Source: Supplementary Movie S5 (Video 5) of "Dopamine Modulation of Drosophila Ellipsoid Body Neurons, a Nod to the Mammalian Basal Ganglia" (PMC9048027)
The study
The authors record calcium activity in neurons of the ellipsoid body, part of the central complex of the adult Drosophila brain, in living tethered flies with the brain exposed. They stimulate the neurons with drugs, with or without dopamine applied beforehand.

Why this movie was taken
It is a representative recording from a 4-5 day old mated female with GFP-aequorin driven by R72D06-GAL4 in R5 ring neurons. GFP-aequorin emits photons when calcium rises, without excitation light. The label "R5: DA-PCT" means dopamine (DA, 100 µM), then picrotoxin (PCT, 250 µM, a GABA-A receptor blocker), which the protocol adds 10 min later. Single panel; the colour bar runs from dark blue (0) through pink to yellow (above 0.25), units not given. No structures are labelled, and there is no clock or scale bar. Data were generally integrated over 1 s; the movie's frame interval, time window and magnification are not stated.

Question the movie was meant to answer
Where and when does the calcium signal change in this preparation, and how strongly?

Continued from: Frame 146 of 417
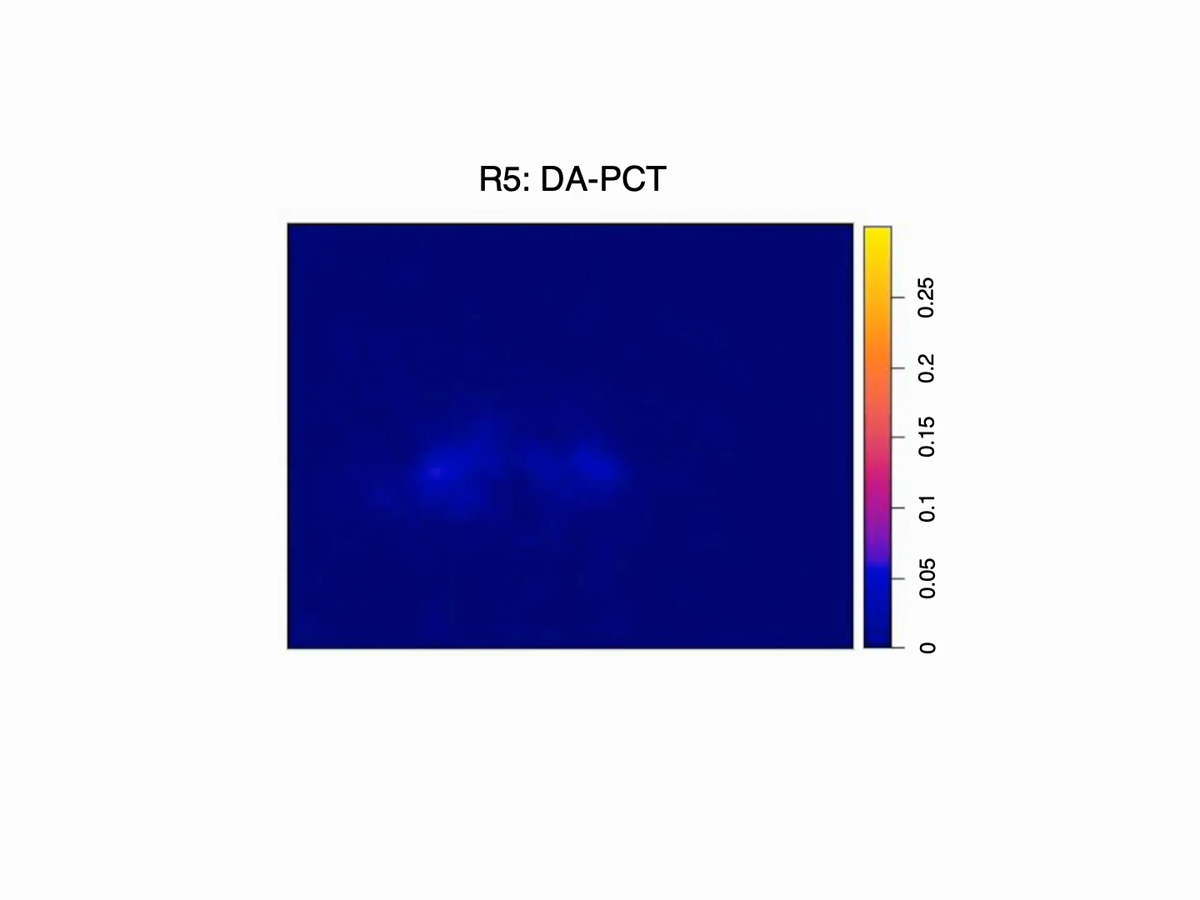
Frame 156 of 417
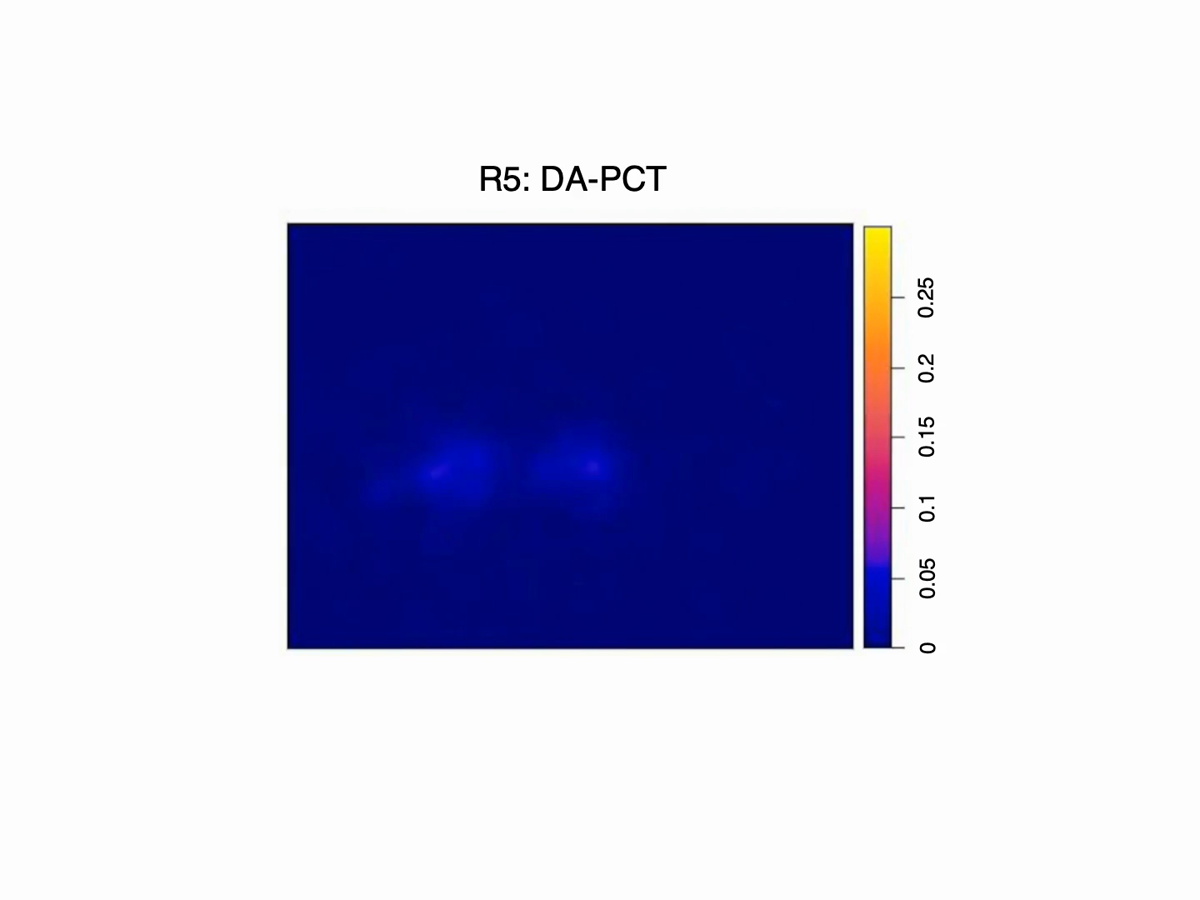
R5 calcium keeps climbing in the central region and reaches its highest overall level so far. The small bright point disappears around frames 151 to 153, but the patches as a whole hardly dim, and by frame 156 a point of just under 0.06 stands in each. Summed over both patches, GFP-aequorin emission is now more than four times its opening level. The rise since frame 141 therefore persists across several new images and involves both sides, too broad for a chance cluster of photons. The point nearer the old focus returns to almost the same place, perhaps a real site of stronger calcium entry.

The parallel climb suggests shared drive or a shared easing of inhibition, so a weak picrotoxin response is a fair candidate, with spontaneous co-activation as the alternative. In other work, ring neurons carry GABA and Rdl receptors at their own axon terminals and can inhibit one another there (PMC5511011), so blocking these receptors could raise calcium on both sides together. The gap between the patches is clear; the two halves of the ellipsoid body or paired R5 structures both fit. The lateral site stays near 0.015 to 0.02, with a faint link to the nearer patch that may be a neurite.

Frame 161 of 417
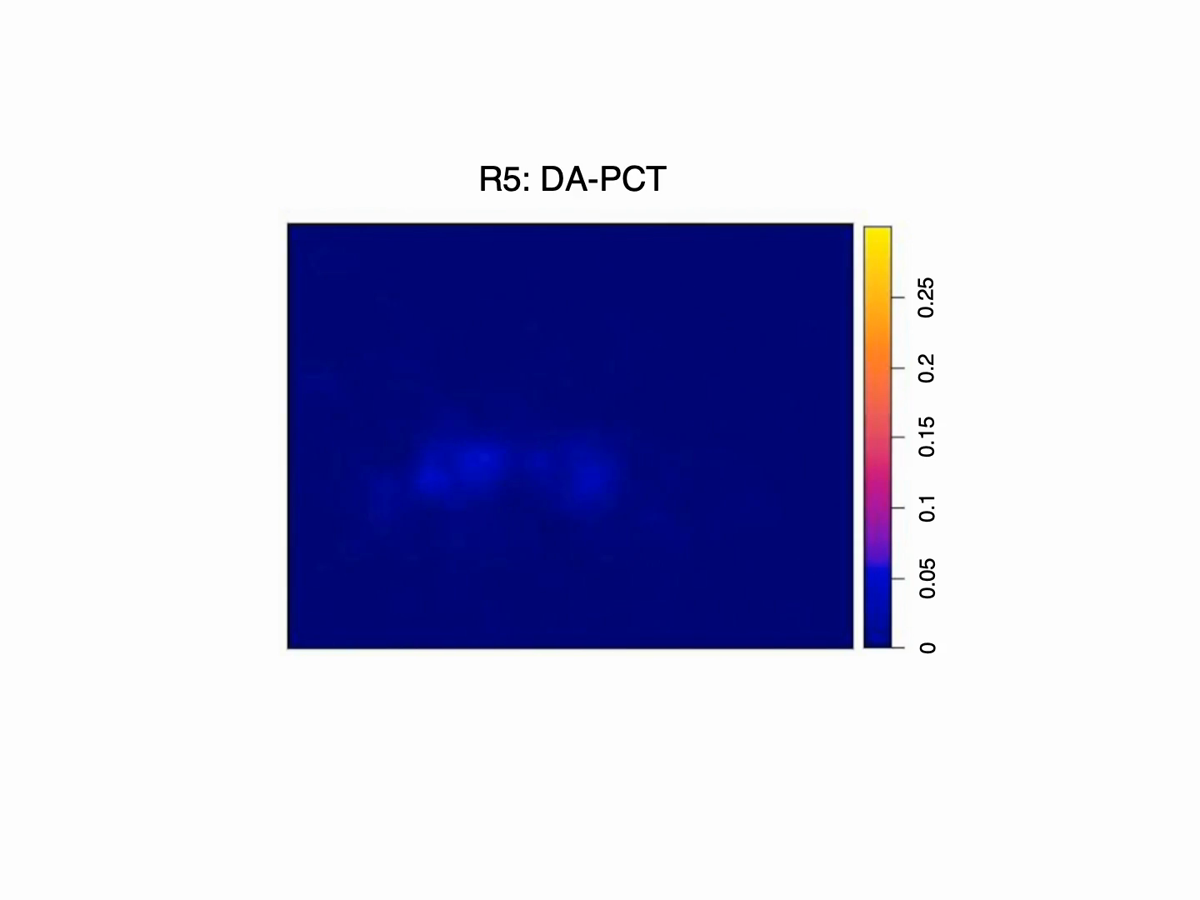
The R5 population eases back from its central peak, mostly in the far patch. The bright points are gone at frame 161, leaving about 0.05 in the patch nearer the old focus and just under 0.04 in the far one. Summed over each patch, the far side falls by about a fifth and the near side by less than a tenth, so total calcium activity remains above its level before frame 141. The pattern of frame 156 is one repeated image through frame 160, so the drop rests on a single new one. Pumps clearing calcium as firing slackens would explain it, and a partial, uneven loss of inhibition is still possible.

GFP-aequorin emission also reappears between the patches, as a small spot of about 0.03 along their upper edge, restoring a faint arch. That tips slightly toward the ellipsoid body ring, although the bridge has come and gone before and paired structures remain possible. The lateral site is still faint, near 0.015.

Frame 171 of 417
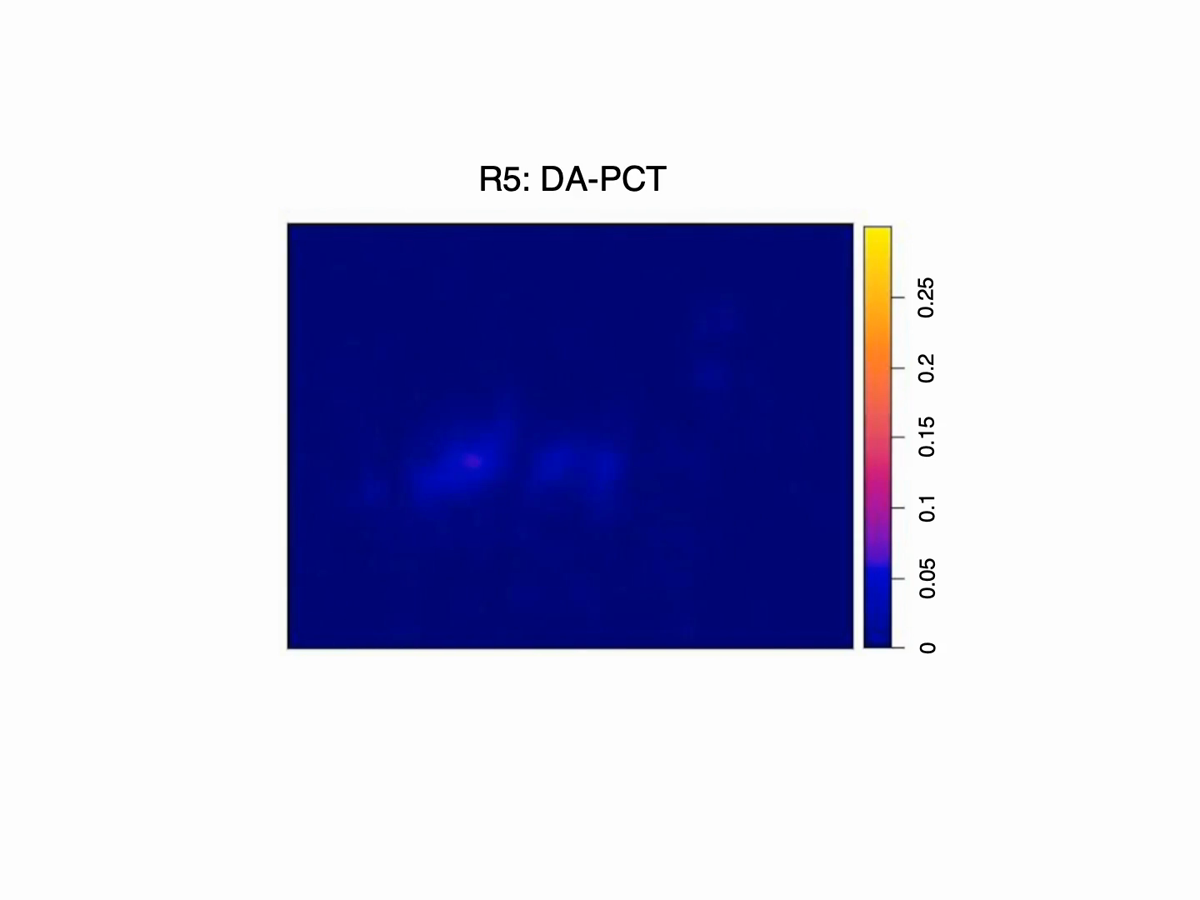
Calcium stays high in the R5 patch nearer the old focus while the patch across the gap sags, so the two sides part. GFP-aequorin emission on the near side reaches about 0.06 at a small point by frame 166 and holds in a new image at frame 171, and this patch as a whole is at its strongest of the movie so far; the far patch stays near 0.03 to 0.04 and splits into two weak parts. The bright point is not where it was at frames 146 and 156: it now lies nearer the midline, within the same patch. A different group of terminals or neurites is probably admitting more calcium.

The one-sided strength weakens my suggestion of shared drive: local input or firing in a subset of R5 cells would explain it as well, and uneven loss of inhibition remains possible. The bridge is gone, leaving the ring unproven. Very faint spots above the far patch at frame 171, near 0.01 to 0.02, are too weak to count as recruitment, and the lateral site stays almost silent.

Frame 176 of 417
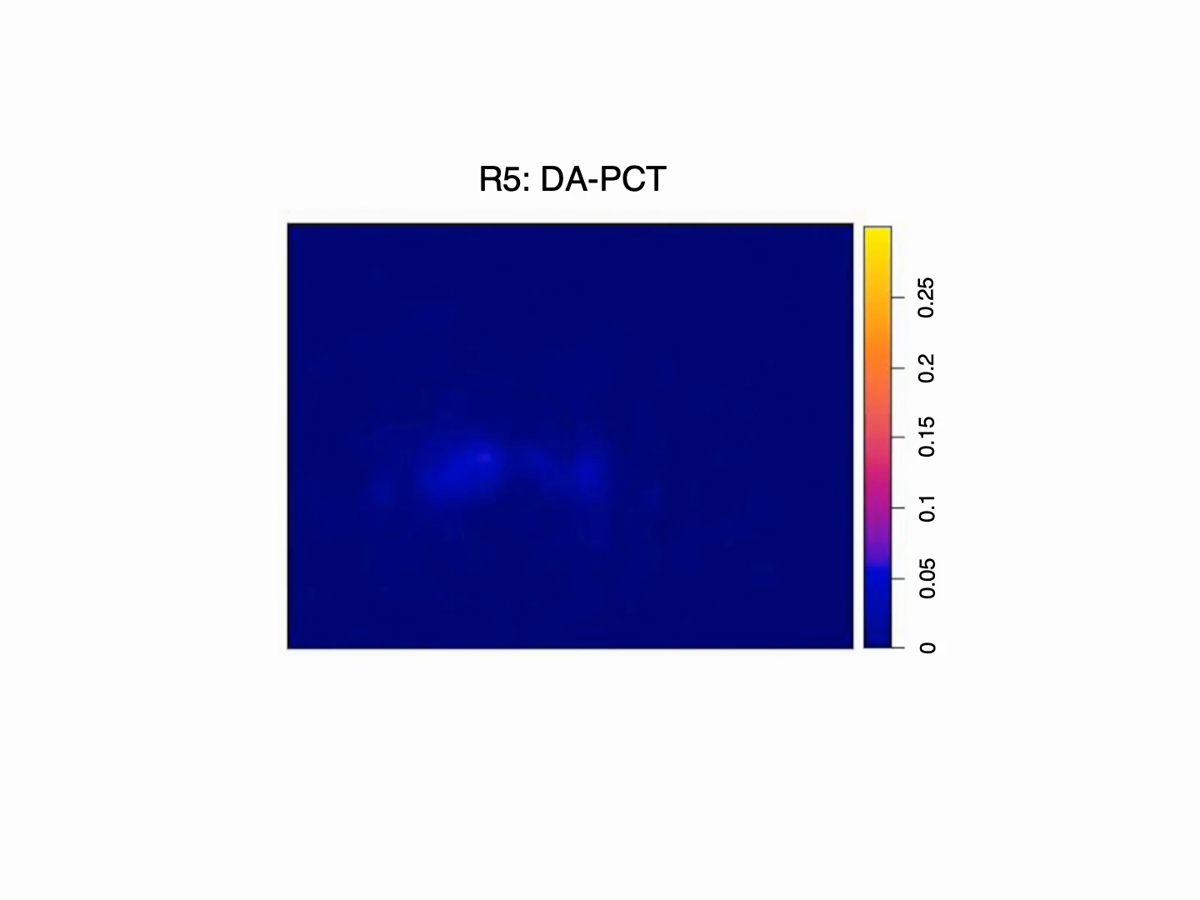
The R5 population stays in its raised but weak calcium state, and the strong site nearer the old focus eases slightly without spreading. GFP-aequorin emission at its bright point falls from about 0.06 to just under that, and both patches as a whole lose roughly a tenth. The higher pattern is unchanged through frame 175, so this drop rests on one new image and its true speed is unknown.

The point lies in nearly the same place as at frames 166 and 171, within the small shift that sparse photons would cause, so one dense group of terminals or neurites on the midline side of the patch has probably stayed active over successive images. Weak firing that fluctuates, with pumps lowering calcium between bouts, would explain the easing. The gap between the patches narrows without clearly closing, leaving the ring unproven. The faint spots above the far patch have vanished, which supports not counting them as recruitment, and the lateral site stays near 0.015.

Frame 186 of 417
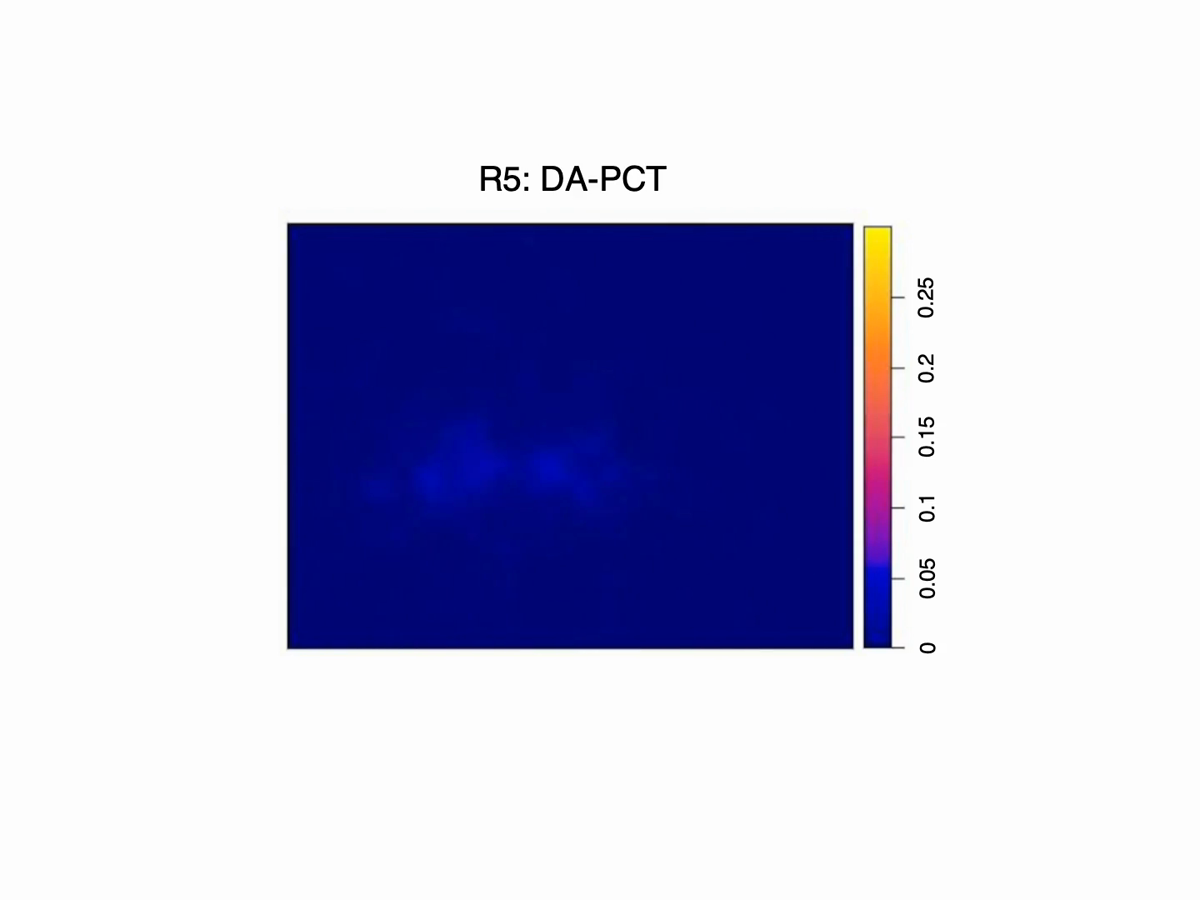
The R5 population settles back to about the calcium level it held before the upturn at frame 141, which is still some three times the central level at the start of the movie. In the patch nearer the old focus, GFP-aequorin emission loses its bright point by frame 181, at about 0.05, and falls to roughly 0.03 to 0.04 by frame 186. The decline now spans successive new images, which makes it firmer than the single-image drops noted before. Firing or synaptic drive probably slackened and pumps cleared the calcium; aequorin consumption should be small at such weak emission, but cannot be excluded.

The far patch does not fall with it: its total holds and its strongest part, near 0.04, is now closer to the midline, a shift within photon-count flicker. The two sides are again nearly equal, with a gap between them and no ring. A response that crests and wanes would fit, as would a spontaneous bout on a raised baseline. The lateral site disappears at frame 181 and returns near 0.015, without resuming its bouts.

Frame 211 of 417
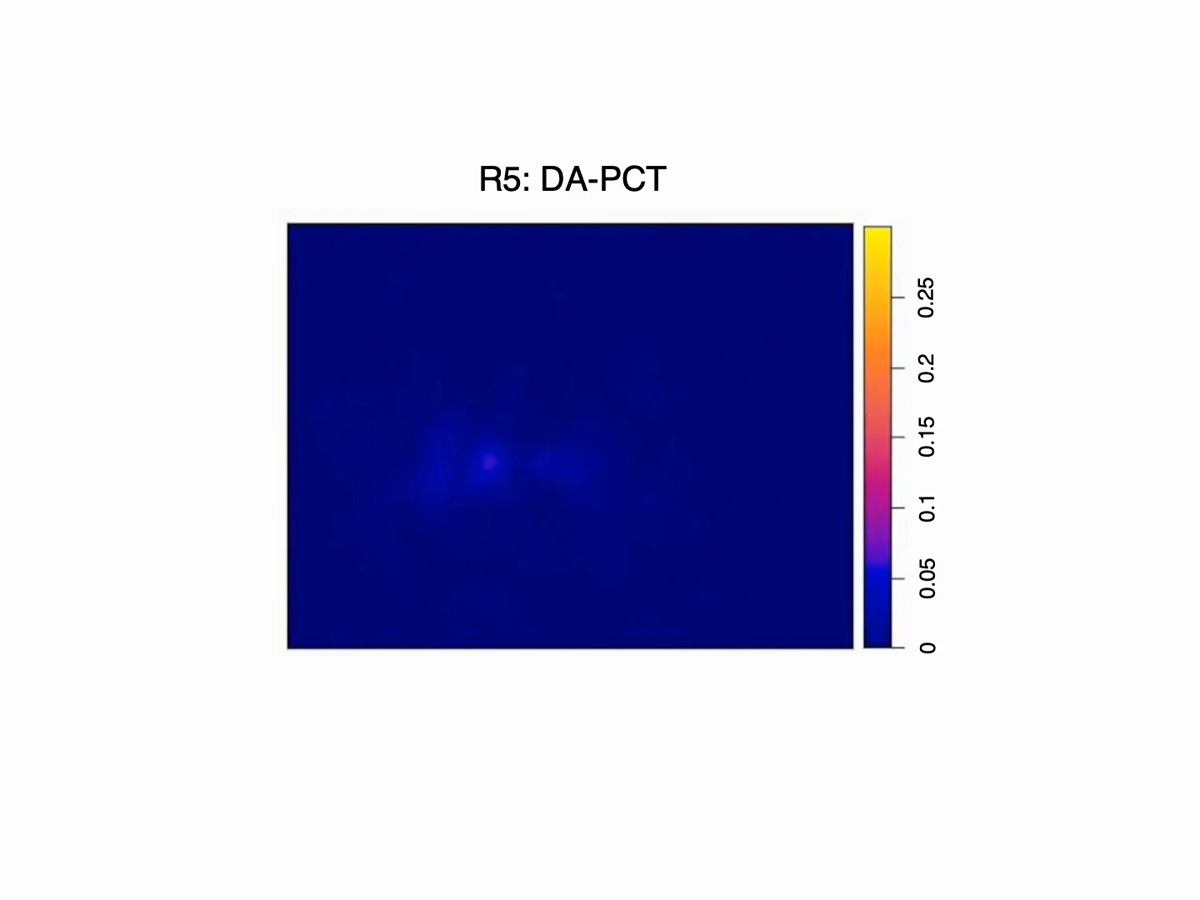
Calcium entry in the R5 population now concentrates at one small site on the midline side of the patch nearer the old focus, while total central activity slowly declines. GFP-aequorin emission there strengthens by frame 191, reaches about 0.06 in the images of frames 196 to 205, dips to about 0.05 at frame 207, then returns to about 0.06 at frame 211. The point sits almost where it did at frames 166 to 176, so chance photon clustering is unlikely: the same site is bursting again.

A dense group of terminals or neurites driven in bursts, with pumps clearing calcium between them, would explain this. The far patch flickers and ends weaker, at about 0.02 to 0.03, arguing against shared drive here. The lateral site stays near 0.01, then is almost lost by frame 211. Picrotoxin could be acting unevenly, leaving this site least inhibited, but spontaneous bursting fits equally well, and bright, broad release from inhibition is still absent.

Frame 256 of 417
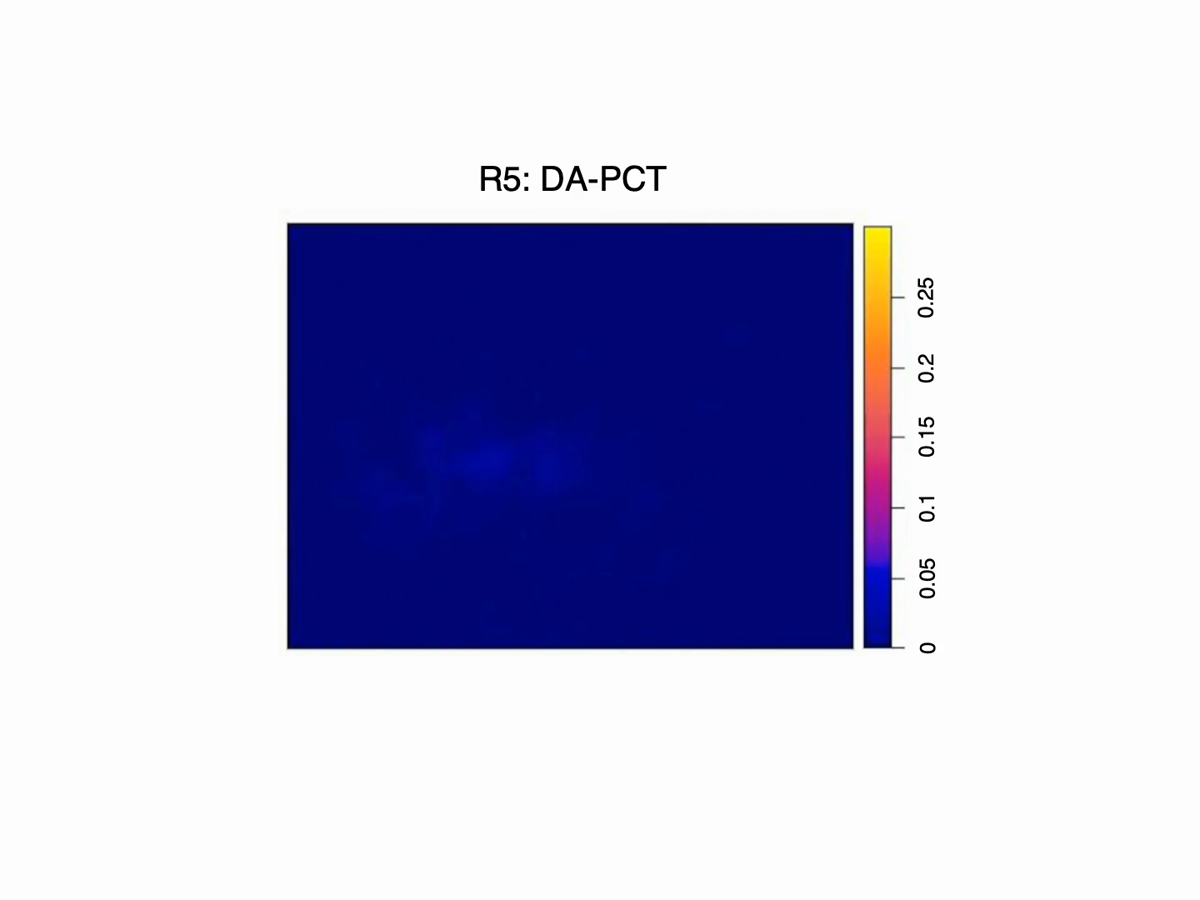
The R5 population drifts down toward rest: total central GFP-aequorin emission falls by almost half between frames 211 and 256. The midline-side site does not burst again but stays the strongest point for much of the interval. It drops from about 0.06 to 0.03 at frame 216, recovers to about 0.04 through frame 240 and again near frame 249, and is about 0.02 at frame 256. Drive to this site probably lapsed in steps while pumps cleared the calcium, so whatever loosened its restraint is not being sustained.

The far patch fades alongside it, from about 0.025 to 0.015, so both sides share the slow decline even though the bursts did not match. The gap is clear at frames 226 and 233, weakly bridged at 241 and 249, then partly reopened, leaving the ring unresolved. The lateral site only flickers near 0.01. Waning drive, restraint by the earlier dopamine, or loss of usable aequorin could all contribute; steady loss of inhibition should have kept the site active or recruited its neighbours.

